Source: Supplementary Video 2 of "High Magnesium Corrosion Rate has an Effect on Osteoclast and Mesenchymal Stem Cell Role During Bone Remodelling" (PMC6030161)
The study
The authors corrode pure magnesium discs in culture medium for 72 h and test how the soluble products (Mg ions) and insoluble products (corrosion granules) affect human bone marrow mesenchymal stem cells (hMSCs) and osteoclast-lineage cells in vitro.

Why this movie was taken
It is live imaging of hMSCs in medium that still contains granules. Cells attached for 24 h in growth medium, which was then replaced with the conditioned medium. Mg100 is the undiluted stock (about 15.9 mM Mg, about 1.5 mg/ml granules); a companion movie shows the 1:2 dilution, Mg50. The frames carry no label, so the concentration rests on caption and file order and is not certain. Single greyscale transmitted-light view, no fluorescent marker described. Cell-IQ system, 37 °C, 5% CO2, one image every 10 min for 48 h. No clock or scale bar in the frames.

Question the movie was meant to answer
How do hMSCs look and behave over time in medium containing corrosion granules, and what happens to the granules?

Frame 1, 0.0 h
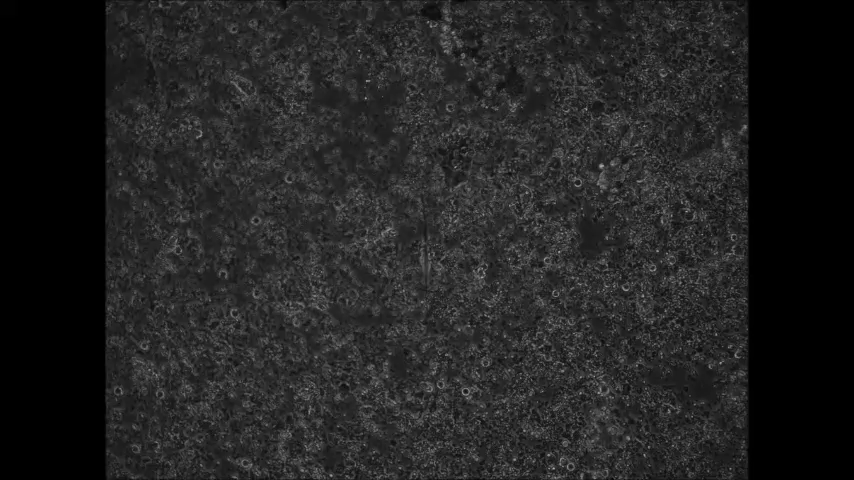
Human bone marrow stromal cells are sharing their culture surface with the debris of corroding magnesium. These cells normally adhere through integrins, spread into long spindles, and crawl by pushing out actin-driven lamellipodia and retracting their rear. They can also drag, gather and engulf particles they touch. Corroding magnesium releases Mg ions, hydroxide and hydrogen; in culture medium the solids are typically magnesium hydroxide mixed with carbonates and calcium phosphates. The experiment asks whether attached cells stay alive and motile under this load, and whether the granules stay put, dissolve, or are moved and taken up by cells.

At the start, settled granules cover nearly the whole surface as a fine, refractile carpet that hides most cell outlines, so neither cell number nor health can be judged yet. A faint elongated outline near the centre is probably a spread cell, which would fit the 24 h of prior attachment. Smooth gaps in the carpet may be uneven settling or places where cells have already removed granules; one frame cannot separate these. The scattered small bright rings could be rounded cells, spherical precipitates or gas bubbles, and a lumpy mass right of centre could be a granule aggregate or a particle-laden cell. Movement should help tell them apart.

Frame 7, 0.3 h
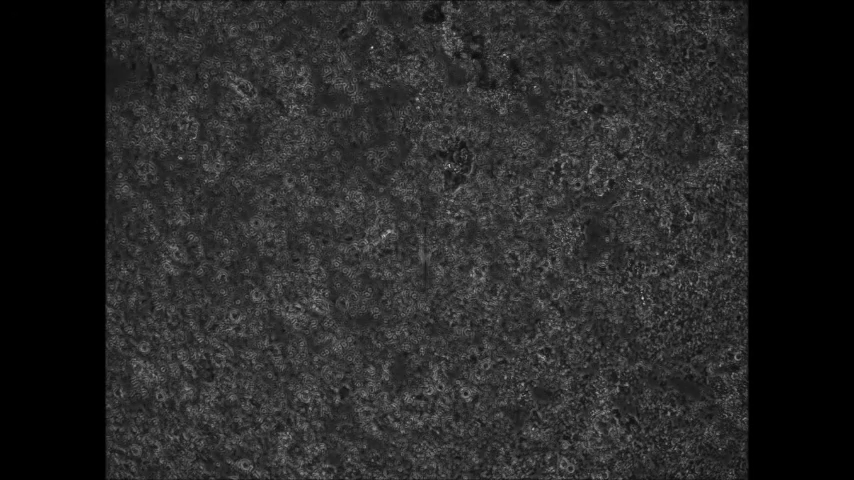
The granule bed is still shifting and settling in the first 20 minutes, and no cell can yet be shown to drive it. The bright lumpy mass right of centre is gone within the first 10 minutes, leaving only a granular patch with a curved edge. That is fast for a crawling stromal cell, so a loose aggregate or bubbles that dispersed or drifted is more likely, although a rounded cell detaching is possible. Many bright rings also fade, but focus drift turns granules across much of the field into halos, so neither dissolution nor uptake can be inferred.

Above the centre, a dark gap around a granule cluster becomes more distinct. A cell there may be pulling granules inward, but sharper contrast could look the same.

The faint outline near the centre, which I called a probable cell, stays straight and stationary. It tapers at both ends and spans only about a fifth of the field's height, so a spread cell lying still beneath the granules remains the best reading, though 20 minutes without movement cannot prove it. Cell survival and motility remain unjudged.

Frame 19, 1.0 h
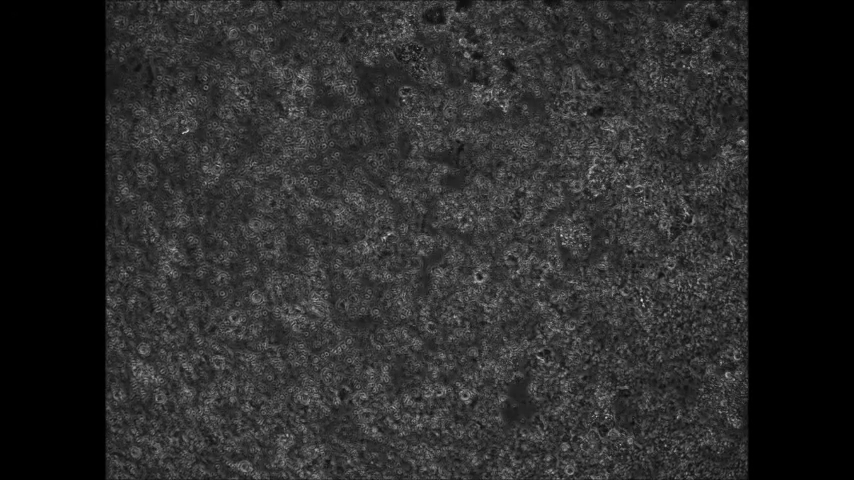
The granule bed is breaking up in patches: loose rafts shift or lift away within single 10-minute steps, while most of the carpet stays put. The cluster above the centre holds its place until 0.9 h, then is gone by 1.0 h, leaving a smooth, bare gap. This weakens my suggestion that a cell there was drawing granules inward, since gradual gathering should have tightened the cluster rather than removed it at once.

Another bare patch opens beside the centre by 0.6 h, along the thin, straight line there, with a rounded cap of granules at its upper end. By 1.0 h the cap has moved a short way down the line and the patch has partly refilled, so a cell process may be moving granules there. One more gap opens lower right by 0.9 h. A compact cluster forms near the top by 0.7 h, and another fills part of a gap to the right. Such abrupt, scattered changes probably reflect weakly bound granules moved by fluid flow, or perhaps gas, though contracting cells beneath could tug rafts loose. No spindle-shaped body or advancing edge is resolved, so survival and uptake remain open.

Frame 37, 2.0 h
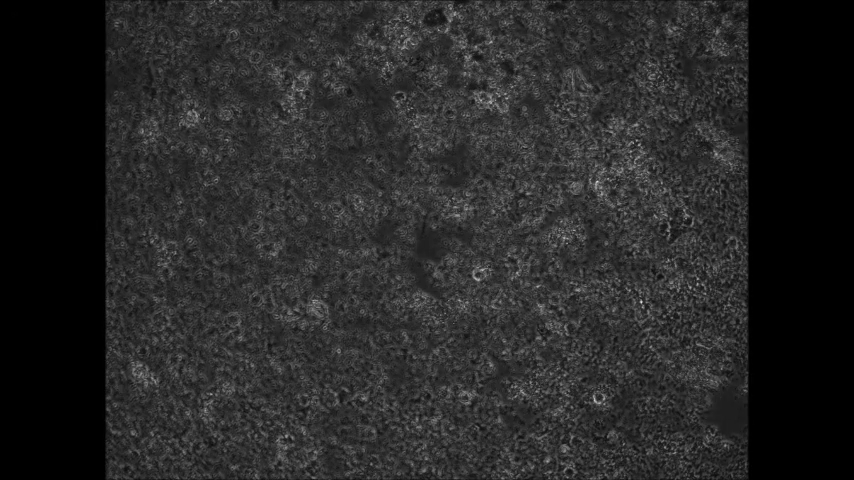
Granule clearing now becomes local and partly progressive, which makes traction from cells beneath the carpet more plausible than it was an hour ago. The gap beside the centre closes mostly by 1.2 h, reopens by 1.3 h, widens until 1.7 h, then extends as a curved tail by 2.0 h, while granules collect just beyond its lower margin. The straight line at that spot fades as the gap reopens, and a shorter, slightly tilted dark line enters the gap's upper end, as a cell process might. A spread stromal cell contracting its actomyosin cytoskeleton could drag attached granules this way, but flow could also peel the sheet from a weak edge; no cell body or advancing edge is resolved to decide.

Another gap appears at the right margin by 1.5 h and enlarges sharply by 2.0 h, beside streaked material that hints at aligned or stretched granules. Meanwhile the lower-right gap partly refills, and the compact cluster near the top is gone by 1.3 h, so loose transport continues.

A bright ring right of centre persists and enlarges, fitting a rounded cell or a growing bubble. Survival and uptake remain unjudged.

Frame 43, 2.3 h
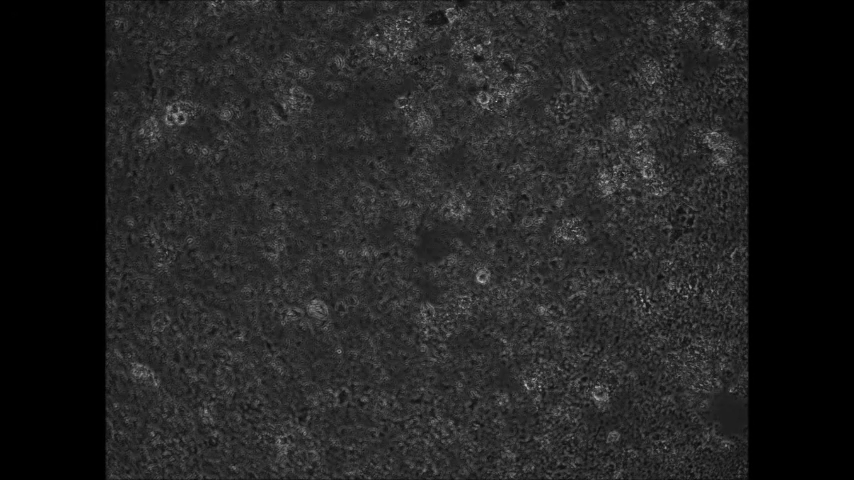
The granule layer is resolving into separate clumps, which may mark where cells or sticky aggregates hold particles together. Between 2.2 and 2.3 h, the patch at upper right divides into tighter islands, the mound right of centre gains a clearer border, and the carpet between them fades. Stromal cells gathering granules by actomyosin traction could produce cell-sized islands like these, but so could mineral particles sticking to one another. Because the background also softens within one step, a focus shift could exaggerate both the clumping and the apparent thinning, so I would not call this dissolution or uptake.

The gap beside the centre does not keep advancing: its curved tail blurs and partly fills by 2.3 h, which weakens the case for sustained pulling there. The right-margin gap persists. At upper left, a bright patch becomes a group of adjoining rings, either rounded cells or bubbles. The ring right of centre holds its place without clear further growth, so the growing-bubble reading gains no support. Survival remains unjudged.

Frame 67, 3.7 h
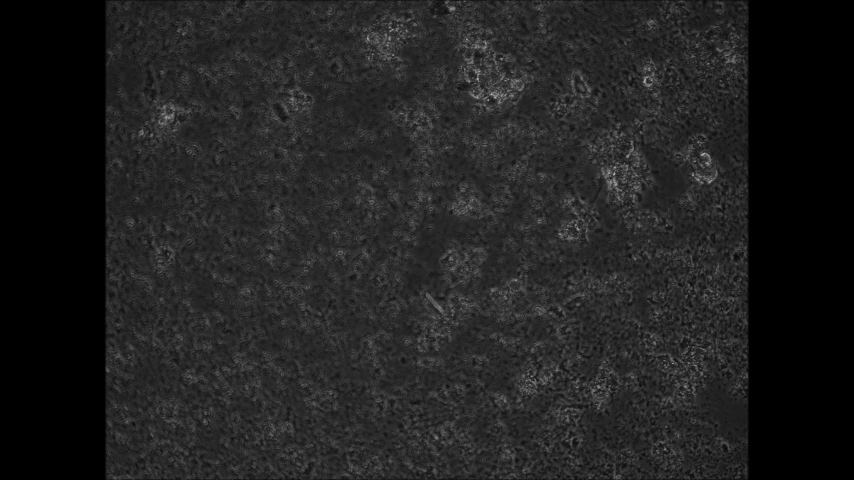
The granule carpet is now compacting into lasting islands, as expected if stromal cells are adhering to the particles and pulling them in by actomyosin traction. At upper right, the loose patches merge into one coherent mound by about 3.0-3.5 h, and a bare zone opens between it and the neighbouring clump by 3.7 h. A thin dark line spans the gap toward a smaller clump below, possibly a cell process or a fold under tension. The mound near the top also tightens behind a sharper edge. Because these islands persist for over an hour, the focus shift I raised earlier cannot explain them, though mineral particles sticking together still could.

The ring right of centre is lost between 2.6 and 2.8 h, breaking into a lobed granular patch at the same place. A rounded cell re-spreading beneath its granules fits that at least as well as a burst bubble. A straight rod emerges near the centre by about 3.0 h and persists, probably a crystal or fibre. No cell body or uptake is resolved, so survival remains unjudged.

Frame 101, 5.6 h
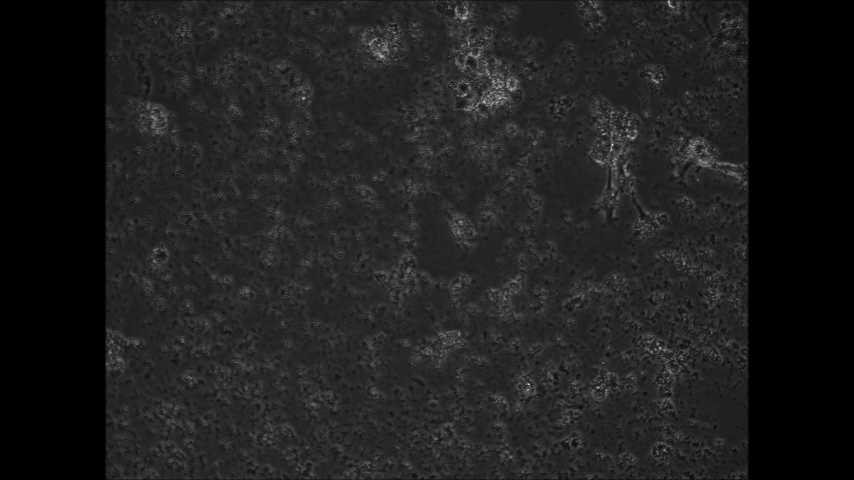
Living stromal cells are now showing themselves: they pull granules into their own mounds and strip the surface around them. At upper right, the smaller clump stays separate until 4.3 h, then joins the mound by 4.6 h. Dark processes extend from the mound's lower end over the same period, and by 5.2-5.6 h several stand out as straight, parallel strands, one ending in a granule clump across bare surface. Mineral sticking alone would not make such strands. They are probably elongated cells or trailing processes held taut by actomyosin between adhesions, so the dark line I noted at 3.7 h was more likely a process than a fold. The neighbouring mound at right also draws out a long granule-coated extension by 5.6 h.

Beside the centre, a loose patch tightens into a spindle-shaped island within a widening clearing, probably another loaded cell. At least some cells therefore appear alive and contractile, but granules on their surface cannot be told from engulfed ones.

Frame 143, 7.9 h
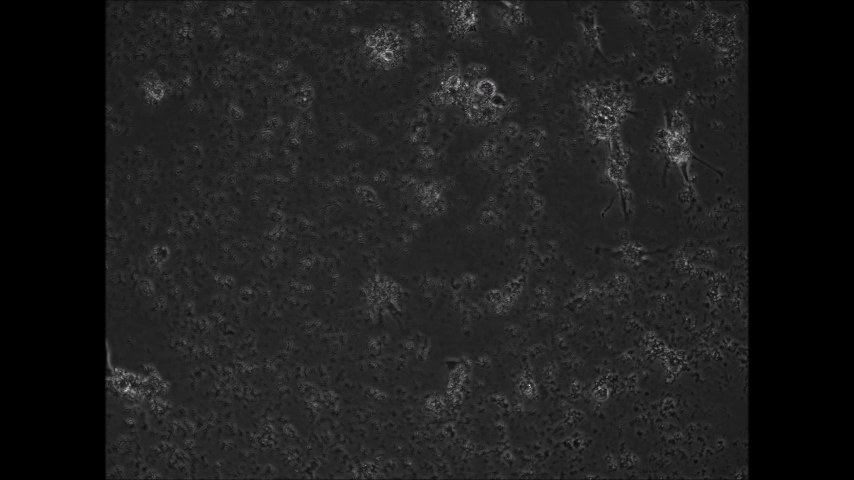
Stromal cells are now crawling while still carrying granules, which makes active cell traction the best explanation for the clearings around them. The loaded island beside the centre sends out a thin process by 6.0 h, trails a tail at 6.4 h, then shifts up and away along the line of that process by 7.5 h, leaving bare surface behind. The carpet is also thinning at upper left, where no cell is resolved, so hidden cells, washing away or dissolution may add to the clearing.

At upper right, the mound's strands lengthen, and by 7.1-7.5 h a single thin tether links it to a distal clump. By 7.9 h the visible link is gone and the clump has processes on both sides, so it is probably a separate cell whose shared attachment gave way. The neighbouring cell or cell group loses its long extension by 6.8 h and later extends several processes downward, suggesting repolarisation.

Below the centre, another loaded island stretches, compacts by 6.8 h and re-elongates by 7.9 h; retraction fits, but division cannot be excluded. One curved dark rod seems to drift freely, so not every dark line is a process. Uptake remains unresolved.

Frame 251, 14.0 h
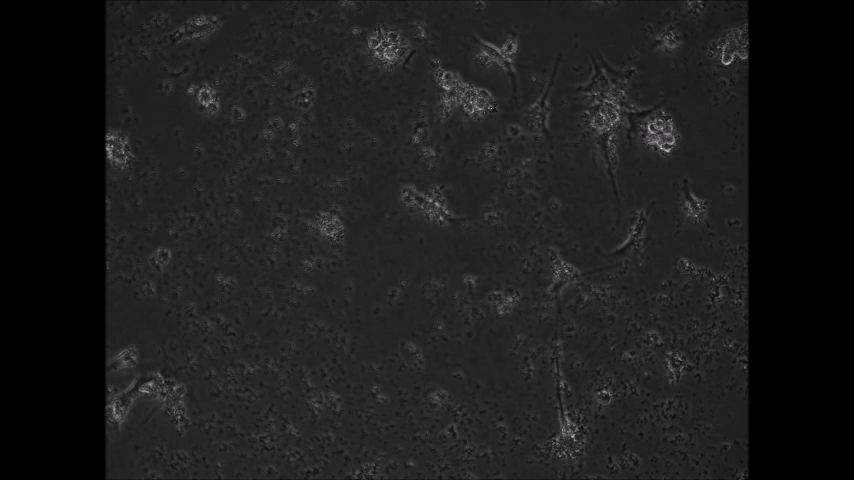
The stromal cells now act as mobile granule collectors, gathering particles and moving on through repeated stretching, contraction and re-spreading, and the first nearly bare cells appear. Smooth, elongated cells show at the left margin by about 9.5 h and along the upper edge by 11-12.5 h, the typical adherent form of these cells. Below the centre, a loaded cell reaches a neighbouring clump by 9.9 h, appears to merge with it by 10.9 h, then crawls away with its load, trailing a long, thin tail by 14.0 h. Slow release of rear adhesions would explain that tail.

At upper right, the mound's strand lengthens until 10.9 h, then its tip separates and becomes a crawling spindle by 12.9-14.0 h, so the mound probably held several cells. The once-tethered clump stretches at 8.9 h, compacts by 10.9 h and spreads again by 14.0 h, supporting its reading as a separate, living cell. The neighbouring group sheds a small cell at about 9.3 h, then loses most processes and rounds into a tight cluster; departing cells, weakened adhesion or damage could explain this.

The carpet thins across the whole field until about 10 h, even where no cell is resolved, then hardly further. Transport by cells cannot be the only visible possibility; hidden cells, washing away or dissolution may contribute. Uptake remains unresolved.

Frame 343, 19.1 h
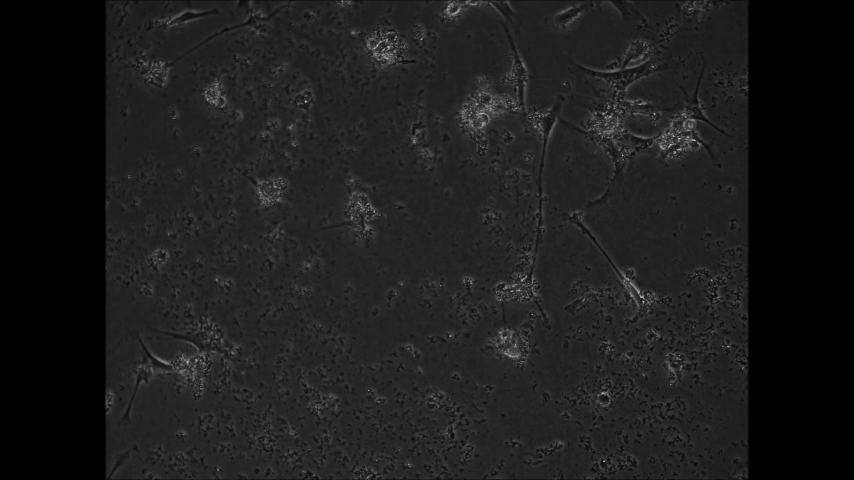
The stromal cells remain vigorously motile and now stretch thin processes across the ground they have cleared, reaching one another or fresh granules. The crawling spindle at upper right becomes multipolar by 14.8 h, then a long, straight bipolar cell by 17.4 h; by 19.1 h its body sits at the granule-rich border, trailing a taut tail. Beside it, the once-tethered cell, still loaded, sends a process upward that forms one continuous strand with another cell's downward extension by 18.3 h, probably two cells in contact.

The tight cluster bears processes again by about 16.8 h. The small cell it had shed earlier crawls back and rejoins it only by about 17.5 h, so the newcomer does not explain those processes and lasting damage is now less likely.

Below the centre, the loaded cell recoils along its "tail" by 14.8 h, so slow rear release was probably wrong: the process was firmly anchored, perhaps leading. Where few cells pass, the remaining granules keep much the same pattern throughout, which argues against rapid dissolution at this stage. Uptake remains unresolved.

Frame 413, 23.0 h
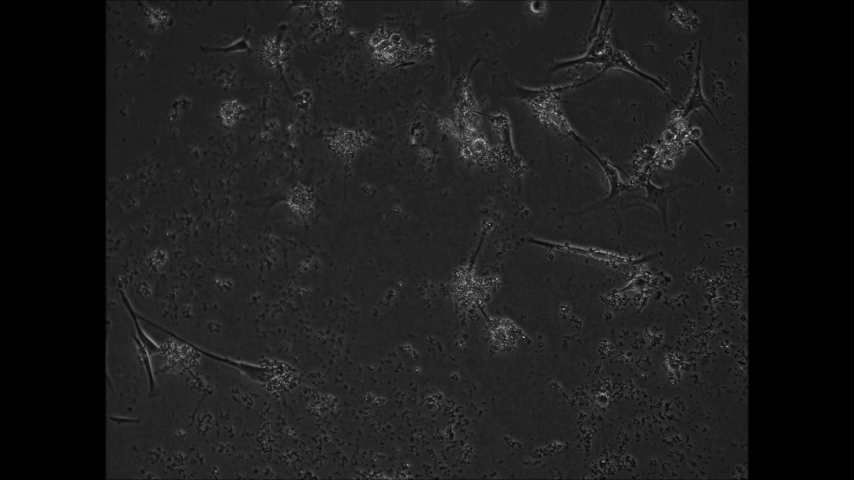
The stromal cells keep exploring by stretching, collapsing and re-polarising, and they carry granules through each cycle. The long spindle at right shortens between 19.8 and 21.0 h, re-elongates along a new axis by 21.7 h, and by 23.0 h reaches a granule clump that a second loaded cell has just crawled into. That second cell had emerged from the granules below the spindle at about 21 h. The spindle's axis change suggests old adhesions were released and the actomyosin cytoskeleton reorganised.

The two-cell strand breaks between 19.8 and 20.4 h, and a compact, rounded body retreats to the lower clump and merges with it by about 21.0 h. Elastic recoil fits, though rounding before division cannot be excluded.

At upper right the cells draw apart around a widening bare space while staying linked by taut processes, so the mound is a connected cell group. Bright rings in its tight cluster could be vacuoles, blebs, rounded cells or bubbles.

At lower left, a cell advances into the carpet from about 21.0 h, trailing a long tail and collecting granules at its front. Some carpet survives beyond it. Uptake remains unresolved.

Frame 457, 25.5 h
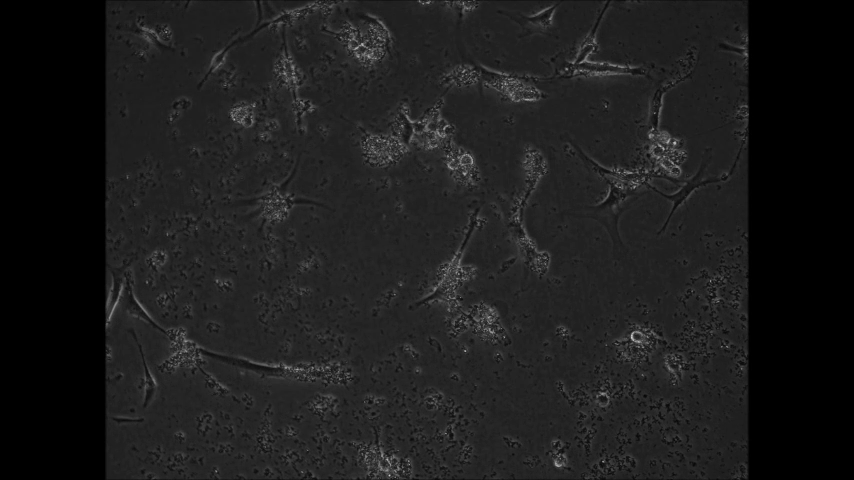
The stromal cells are still collecting and redistributing granules, and contacts between them form and break within an hour or two. The long spindle at right separates from the granule clump it had reached by 23.8 h, contracts its body, and by 24.6 h has a thin tether to a small clump there. It then retreats with that clump in tow and forms one strand with a loaded cell above by 25.5 h. Actomyosin tension through adhesions could tow the clump, though it may be a small cell rather than granules alone.

The lower-right clump's bright ring at 23.4 h gives way to a stretched spindle by 24.2-24.6 h, then a ring returns at 25.1 h. That cycle favours a contracting or rounding cell over a bubble there; no division is visible.

At upper right, a taut link breaks by 24.6 h and the loaded cell withdraws. At lower left, the granule-covered front keeps advancing. Uptake remains unresolved.

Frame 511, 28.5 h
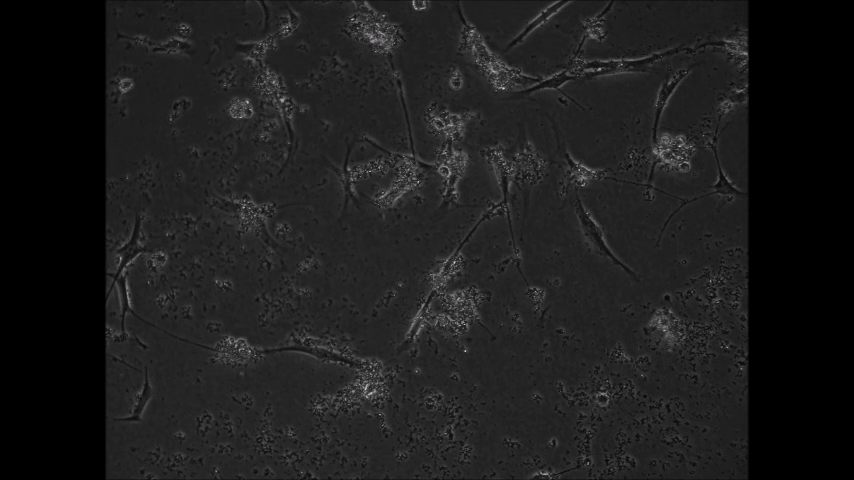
The stromal cells keep pulling apart and reconnecting, and their processes act as tow lines as well as probes. At lower left, a granule-laden cell from below extends a process toward the advancing front by 27.0 h, then shifts to the front and merges with it between 27.5 and 28.5 h. The speed fits a tensed process shortening after its rear adhesions let go. Behind the front, the loaded cell moves forward as its rear link thins to a thread.

Near the centre, the two-lobed loaded strand separates into at least two cells. One tapers toward a small clump it leaves behind on a tether, while its neighbour reaches it with a long process by about 28 h.

At right, a nearly granule-free cell slides out from under a loaded partner and becomes a smooth spindle by 28.0 h, so load differs between neighbouring cells. The lower-right ring disappears into a spread granular patch by 28.5 h, probably re-spreading. Uptake remains unresolved.

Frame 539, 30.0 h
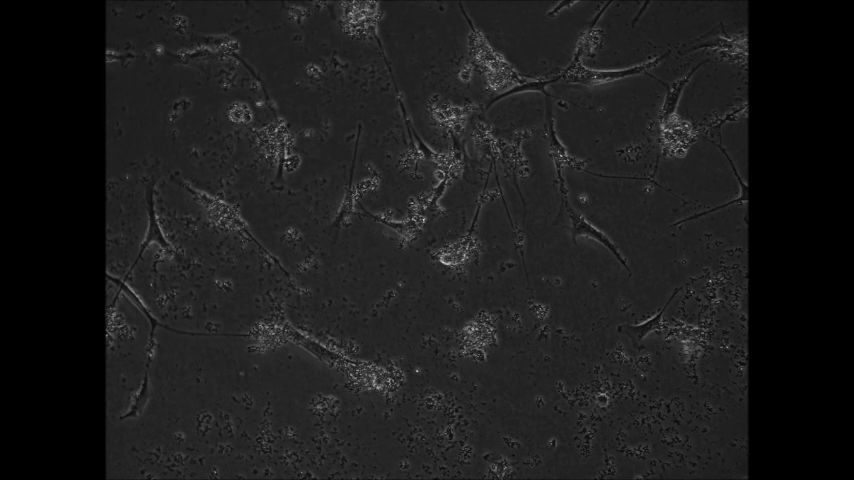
The stromal cells are under enough tension to recoil within minutes when an attachment fails, and one now appears to leave granules behind. Near the centre, the long loaded strand stretches until its tip nears the lower-left front by 29.2 h. By 29.5 h it has snapped back into a compact, bright-edged body hanging from its upper processes, as expected if the far adhesions failed and actomyosin pulled the cell in. Its neighbour separates by 29.0 h and stays a compact clump without clear processes, either a rounded cell or shed granules.

At lower right, a nearly bare, tapered cell slides out of the granular patch by about 29.2 h while most of the patch remains. This supports re-spreading there and suggests much of that load was external, though engulfment of some granules is not excluded.

Left of centre, the ring-shaped mound compacts by 29.2 h, then divides, one loaded part reaching the neighbouring cell by 30.0 h. The lower-left front hardly advances as its rear closes up.

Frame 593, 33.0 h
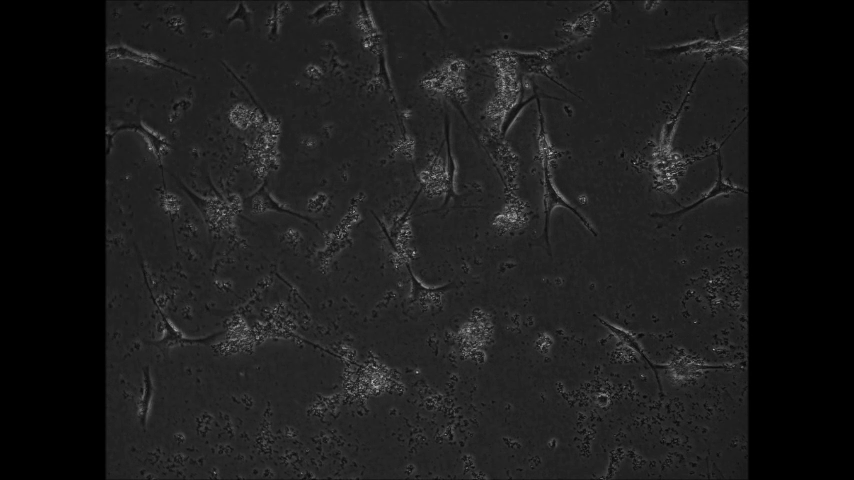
The stromal cells keep trading contacts under tension, and one of my claims about shed granules now needs revising. Near the centre, the recoiled cell extends a new process by 30.5 h, meets its loaded neighbour by 31.0 h and forms a stretched V by 32.0 h. By 32.5 h the contact has failed: one arm has sprung back into a compact clump, and a cell with a smooth, broad edge remains at the other end. Recoil and re-extension within about three hours mean that cell survived the snap.

Nearly bare cells also emerge beside the central cluster and below the mound at left, so loaded clumps can hide several cells.

At lower right, the patch I read as left-behind load compacts, shifts and has processes by 33.0 h. It probably holds another cell, which weakens the case for external load, while the departed cell now carries granules again.

The clump below the centre stays put without clear processes, fitting shed granules or an inactive cell. Uptake remains unresolved.

